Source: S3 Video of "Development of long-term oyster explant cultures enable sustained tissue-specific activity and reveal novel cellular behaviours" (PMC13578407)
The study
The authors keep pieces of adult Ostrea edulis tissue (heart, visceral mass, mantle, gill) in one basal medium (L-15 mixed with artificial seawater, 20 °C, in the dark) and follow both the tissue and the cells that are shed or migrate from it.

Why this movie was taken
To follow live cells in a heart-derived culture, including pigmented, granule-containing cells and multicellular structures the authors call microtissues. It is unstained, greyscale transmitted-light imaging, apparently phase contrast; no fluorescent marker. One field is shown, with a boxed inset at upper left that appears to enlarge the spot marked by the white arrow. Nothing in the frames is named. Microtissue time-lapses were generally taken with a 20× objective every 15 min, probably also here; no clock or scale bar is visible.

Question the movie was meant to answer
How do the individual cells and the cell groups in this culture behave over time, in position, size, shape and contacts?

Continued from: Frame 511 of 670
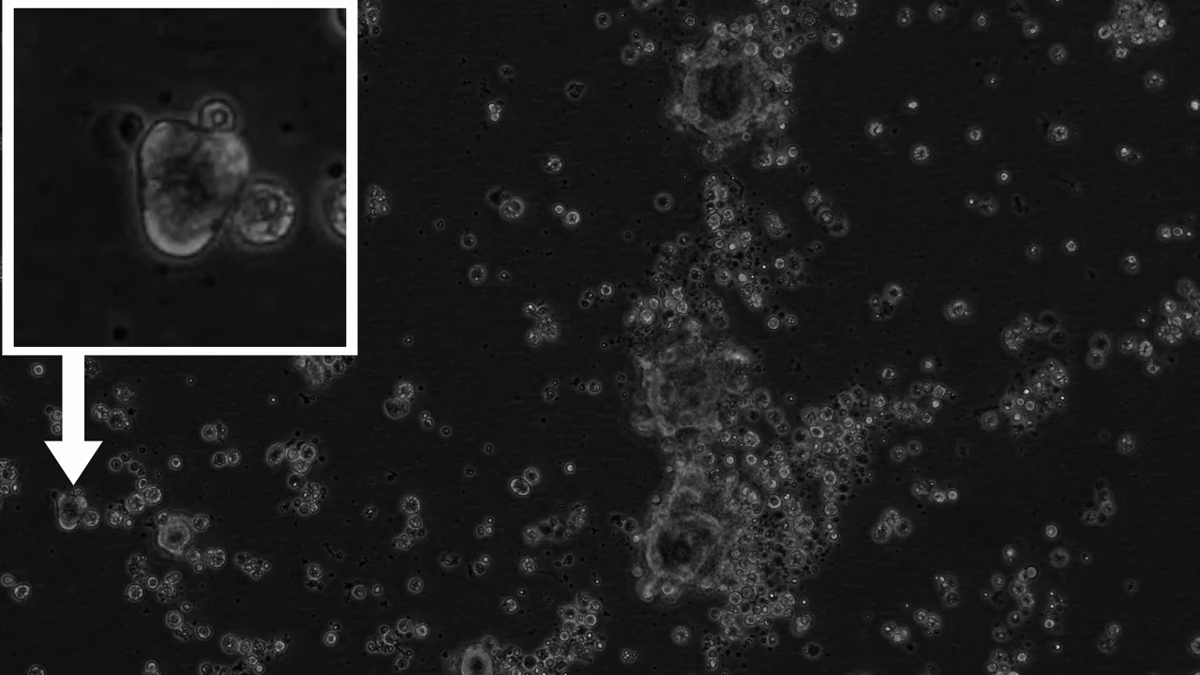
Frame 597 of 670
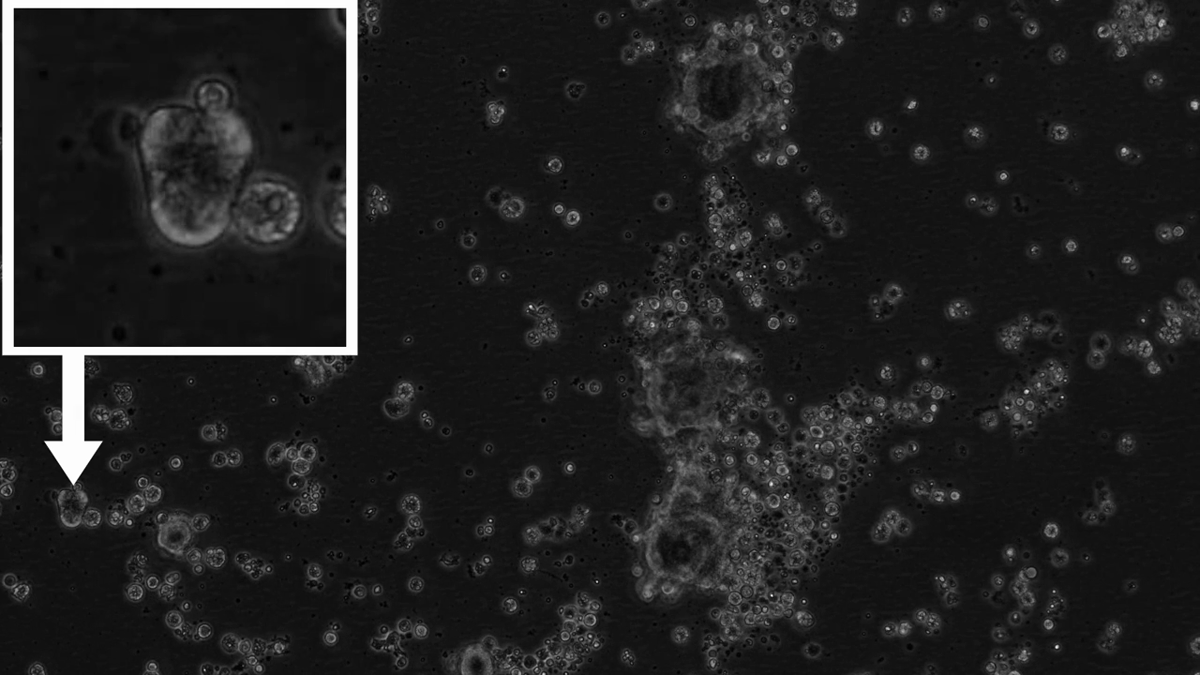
The compartmented body finishes its pivot and settles into a steady, tapered form. Early in the interval it turns a little farther in the same direction: the lobe rises past the granular cell, the base swings toward that cell, and the flank cell is carried along on top. The body also shifts slightly away from its base and evens out into a wedge, then keeps that shape to the end while its covered area creeps up by nearly a tenth. A fast turn that slows and stops is what I would expect if uneven cytoskeletal tension relaxed against the remaining attachments, though this is inferred. A body that can swing so freely is probably held at only a few points, so flattening onto the dish becomes a weaker explanation for its size, and swelling or growth a stronger one.

The granular cell hardly moves and stays in contact, now along the body's narrowing side, so that contact slips without breaking. The shallow notch beside the flank cell persists but does not deepen, so division is still not evident. Its dark granules remain mostly central.

The microtissues and the apron keep their outlines, with only small local shifts among loose cells, so net recruitment has essentially paused. Inside the uppermost, the dark centre goes on widening.

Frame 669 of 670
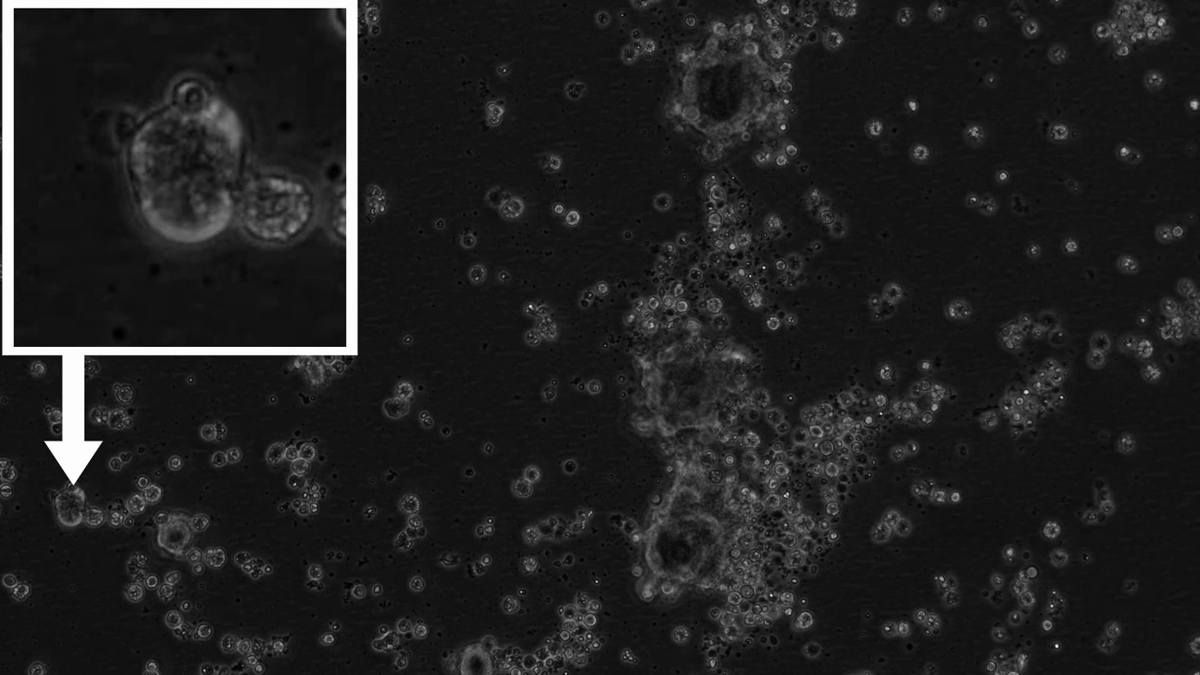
The compartmented body's wedge shape proves to be another pause rather than an end state. It stays almost unchanged for most of the interval, then rounds into a fuller oval near the end. Its narrow lower part broadens, while the notched top rises into a slope toward the flank cell, which shifts to the apex and stays attached. The body's margin seems drawn up around that cell's base, suggesting adhesion pulling on a deformable surface, though overlap could look similar; engulfment is not evident. With little change in overall size as it rounds, redistribution of contents under relaxing cortical tension explains this step better than swelling.

The loss of the notch also argues against a division furrow, although a small enclosed group remains possible. The granular cell stays in contact, slightly less round. The dark round cell remains separate.

The microtissues and apron keep their outlines, but the dark centre of the uppermost still widens and is now about as dim as the bare dish, which fits a hollow or an opening, though thick tissue out of focus could look alike. By the end, loose cells are largely settled, while the attached body and the tissue interiors still change.

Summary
Cells shed from the oyster heart formed two populations: loosely held single cells and anchored microtissues. No clock is shown, so times are frame numbers; the movie holds about 157 distinct images, or roughly 39 hours if one was taken every 15 min. At first, loose cells moved mostly in one shared direction, which swung round at 41–45, so fluid drift probably carried many of them, with some crawling. Most contacts were brief. A large compartmented body entered the enlarged spot by frame 19, rolled, then largely stopped (31–45). It kept two neighbours while others were swept off (61–95), and gained a granular cell (131).

Cells settled progressively: about a fifth were re-found in place between successive images at frame 41, half by about 117 and nearly nine in ten by 387. Cells docked on the lowest microtissue's flank from about frame 31, built an apron by 177–215, were partly compacted (301), and joined a neighbouring clump as a continuous arm (473). The body lost its internal walls (237–301), enlarged (301–643), pivoted (507–511), became wedge-shaped (597) and rounded into an oval (669). The system therefore shifted from drifting cells to attached cells and groups that reshape locally, probably as adhesion increased.

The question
The movie answers this partly. Position and contacts are clear: single cells rearrange early (1, 45, 71) and barely move later (387, 669), while the large microtissues stay put and one collects an apron (31–215, joined to a clump by 473). Shape change is clear for the compartmented body (387, 511, 669). A nearby rounded structure was briefly deformed when another cell came against it (301–315). Size is clear for the body, whose covered area stayed steady to about frame 281, was about half as large again by 387 and had roughly doubled by 643; flattening, swelling or growth could each explain this. Neither division nor fusion could be established. The movie cannot cleanly separate crawling from drift, and early cells cannot always be matched between images. Without markers, cell types and pigment remain unconfirmed.

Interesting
First, the compartmented body changed from a rolling sphere with sharp internal walls (19–215) into a granular, deformable form twice the area that reshaped in pulses (387–669). It could be a large vacuolated cell, a small enclosed group or a foreign organism; protists such as thraustochytrids commonly contaminate oyster cultures [PMC7271890]. The change is certain, the identity is not. Nuclear and membrane dyes, sectioning or DNA barcoding, and an actin inhibitor would test this.

Second, the microtissue cores remodelled in place. The uppermost one's dark centre widened steadily, to about three and a half times its starting area, and ended as dim as the bare dish. The lowest formed a closed bright rim around its dark centre by about 215, and the middle one's early central gap filled by 131. This could be compaction, a forming cavity, thickening or central death. I am fairly sure of the change and unsure of its cause. Confocal stacks with viability and actin stains would help.

Third, single cells became still gradually, during and after the apron's formation. Stronger attachment, less fluid motion or declining health could explain it. I am confident of the slowing only. Tracer beads, viability dye and a gentle-flow detachment test could separate these.

